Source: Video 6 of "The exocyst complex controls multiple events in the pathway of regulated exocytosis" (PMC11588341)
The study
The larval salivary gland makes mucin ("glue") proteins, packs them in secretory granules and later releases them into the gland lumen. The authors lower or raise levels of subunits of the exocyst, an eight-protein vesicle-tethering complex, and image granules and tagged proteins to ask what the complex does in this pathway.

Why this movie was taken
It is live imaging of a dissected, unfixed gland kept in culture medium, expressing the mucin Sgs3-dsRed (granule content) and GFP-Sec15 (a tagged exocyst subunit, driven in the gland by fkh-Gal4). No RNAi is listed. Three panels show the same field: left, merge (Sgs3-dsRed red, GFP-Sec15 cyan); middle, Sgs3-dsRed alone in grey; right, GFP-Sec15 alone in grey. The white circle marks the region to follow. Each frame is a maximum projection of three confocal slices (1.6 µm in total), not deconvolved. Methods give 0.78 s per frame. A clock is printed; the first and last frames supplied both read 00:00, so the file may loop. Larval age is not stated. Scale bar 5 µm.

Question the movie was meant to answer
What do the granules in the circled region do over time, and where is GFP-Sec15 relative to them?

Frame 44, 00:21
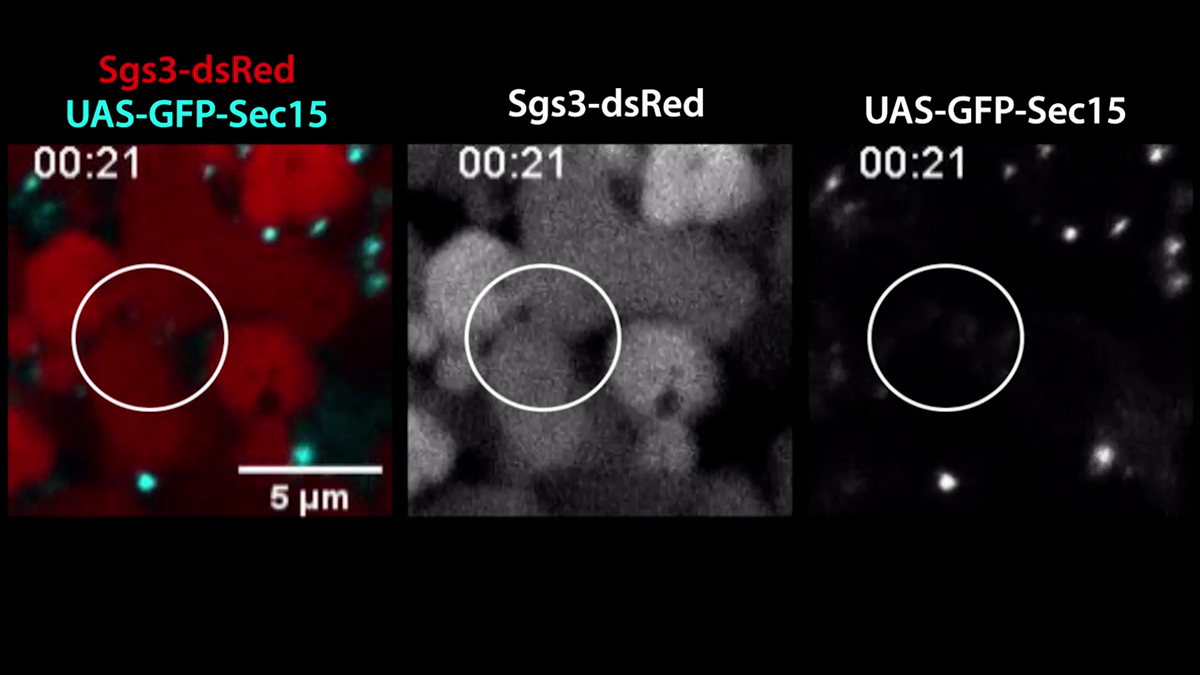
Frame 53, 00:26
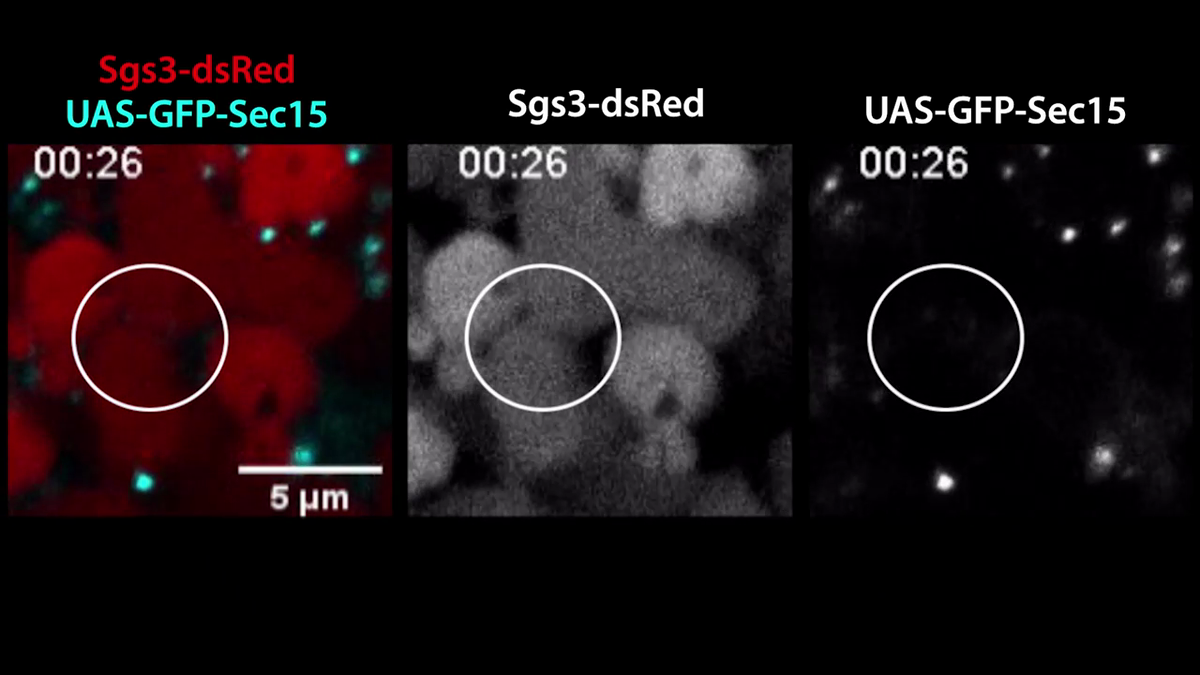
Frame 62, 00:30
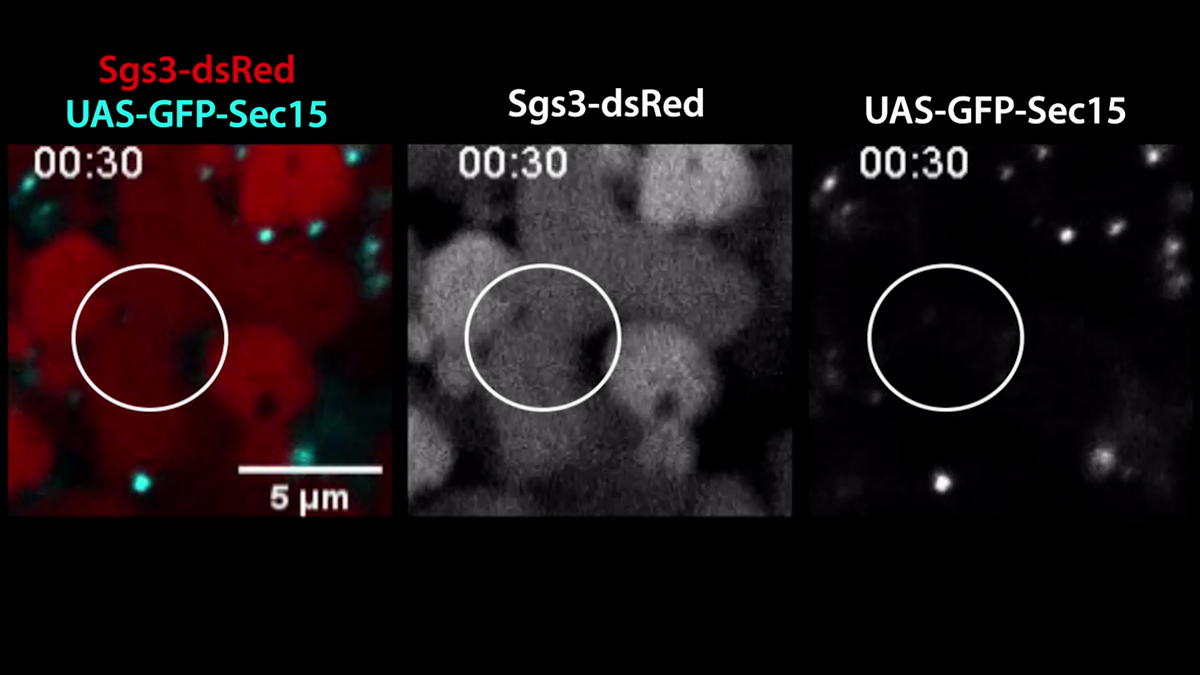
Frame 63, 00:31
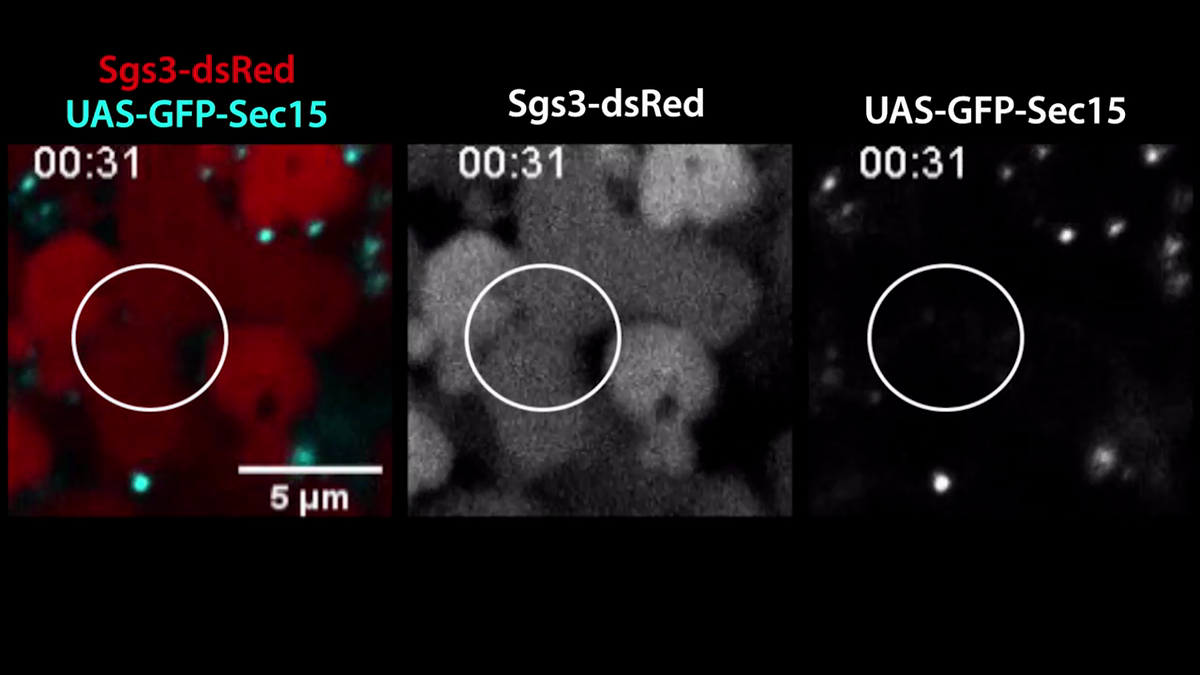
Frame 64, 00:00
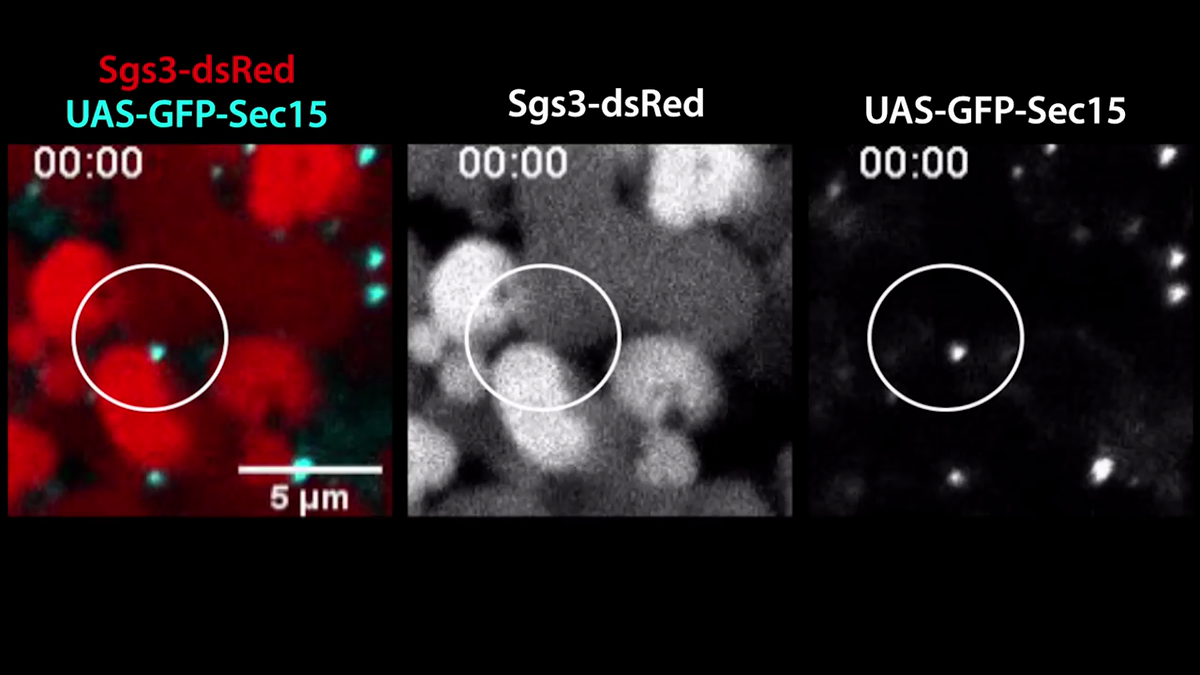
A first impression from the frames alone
After contents mix, the seam stays dome-shaped and bulges into the large body, so the interface may be a perforated double-membrane septum rather than an open neck. Seen: from frame 38 Sgs3 is nearly equal on both sides, yet a darker curved line still outlines the rounded tip of the small lobe across much of its roughly 3 µm width. Compared with frame 37, the dome has advanced roughly 0.4 µm toward the large body. The faint Sec15 ring (about 0.6, later 1.0–1.2 µm) is narrower than the lobe. Inference: a wide neck should not hold a convex partition. A small perforation in a still appressed membrane pair would explain fast mixing, a persistent seam, a ring smaller than the contact and slow loss of two-lobed shape. Overlap of two lobes in the projection is the main alternative. Known: in yeast vacuole fusion, the boundary between two organelles can persist or be internalised as a membrane fragment, so this is a possible but untested route for glue granules.

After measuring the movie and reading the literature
Dark seam after granule fusion resembles leftover cytoplasm
In the one fusion filmed, the dark curved line left between two glue granules that have mixed their contents looks mostly like a cytoplasm-filled cleft beside a Sec15-ringed opening, though no membrane marker was used to test this.

The decisive test cannot be run: this single event (1 of 1) has no membrane marker, z-stack or EM. What follows weighs Sgs3 and GFP-Sec15 signals only.

Two granules differing in Sgs3 content join inside the circle. Lobe signal falls from 170 to 126 to 89 over three distinct images while the adjoining body rises from 55 to 61 to 92; other granules change far less. Mixing is therefore seen, not a focus shift. It begins one image before the compact Sec15 focus becomes a faint ring.

The first reader's dome-shaped seam is there, but it is uneven. In frames 38-41 two left pockets dip 49% and 47%, joined by a 30% band. From -88 to -60 degrees the dip is only 3-10%, against a control limit of 6%, and it is 0-4% by frames 59-63. Farther right, a 20-24% dip merges with the cytoplasmic notch. The ring, centred near -61 degrees, covers part of the weak stretch and part of this edge.

I read the strong seam as a cytoplasmic cleft. A dark cleft was already there before fusion. GFP is about 10 in the pockets and 9 in the notch, but 0.4 in the lumens. Two touching membranes should dim Sgs3 by only about 6-11% (calculation). The middle pocket dip fades from 47% to 25%, as a closing cleft would; the left one changes little.

Several results go against this or limit it. The middle pocket sits half a micron from its old position, so the advance is real there, though the left end does not move. Its GFP is spot-like and might be Sec15 on membrane. GFP at the contact stays about 4, above lumen level, to frame 63. Other dip measures gave 17-19% in the weak sectors, and unstable fits gave 20-24%. A thin septum beside the ring is therefore not excluded; I give it about 10%.

The round ring (axis ratio 0.81-0.95) suggests, by inference, that the contact is tilted and that the lobes overlap in the three-slice projection. A dome outline needs no partition then. Glue granules joined to the lumen are known to keep necks averaging 1.3 µm, and the one Video 7 event keeps a dark border after content loss.

The paper reports the fusion and Sec15 at the fusion point. Fig 7D shows the pockets without comment. The yeast vacuole route remains an analogy. Verdict: seam partly confirmed, perforated septum not supported, cause untested.

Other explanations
1. Perforated appressed septum (about 10%). For: 7-10% dip at -75 to -60 deg in frames 38-57, above control; GFP above lumen level at the contact. Against: the strong seam is too dark for touching membranes; the weak sector reaches 0% by frames 59-63. GFP does not separate Sec15 on a septum from cytosol, so it is not decisive.
2. Overlap of two lobes in projection, without an in-plane cleft (about 15%). For: roughly face-on ring, lobe outline. Against: a maximum projection should fill in clefts, yet 45-49% pockets remain. No z-data to settle it.
3. Focus shift, bleaching or compression (about 5%). Against: body brightens as lobe dims; neighbours change little at the event.

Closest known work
Nearest: PMC10501449 (opened at passages). Glue granules fusing with the lumen keep a neck: FIB-SEM pores before crumpling 0.2-3.7 µm, mean 1.3 µm, 27% area swelling; same gland, but granule-to-plasma-membrane. What is left as new here is one homotypic example with a transient Sec15 ring and a fading cleft.
PMC6299085 (opened at passages): yeast vacuoles fuse at a vertex ring and the boundary membrane becomes an intralumenal fragment; source of the septum analogy, different organism, membranes imaged directly.
PMC9813115 and PMC10099382 (opened at passages): glue granule growth by homotypic fusion, with EM; no passage returned describes a septum or neck.

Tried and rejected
First control arcs were contaminated by neighbouring granules (sd about 10%) and replaced by masked arcs. Step-plus-dip fits gave 20-24% dips in the contact sectors in frames 38-41, against my reading, but were degenerate with widths at their bounds; not relied on. Ring moments after frame 45 are noise. Left and base edge measurements were unstable. Searches for a glue-granule septum or exocyst ring found no match, which does not prove absence. An earlier statement that the ring lies exactly over the weak sector is corrected: it spans about -70 to -52 deg.

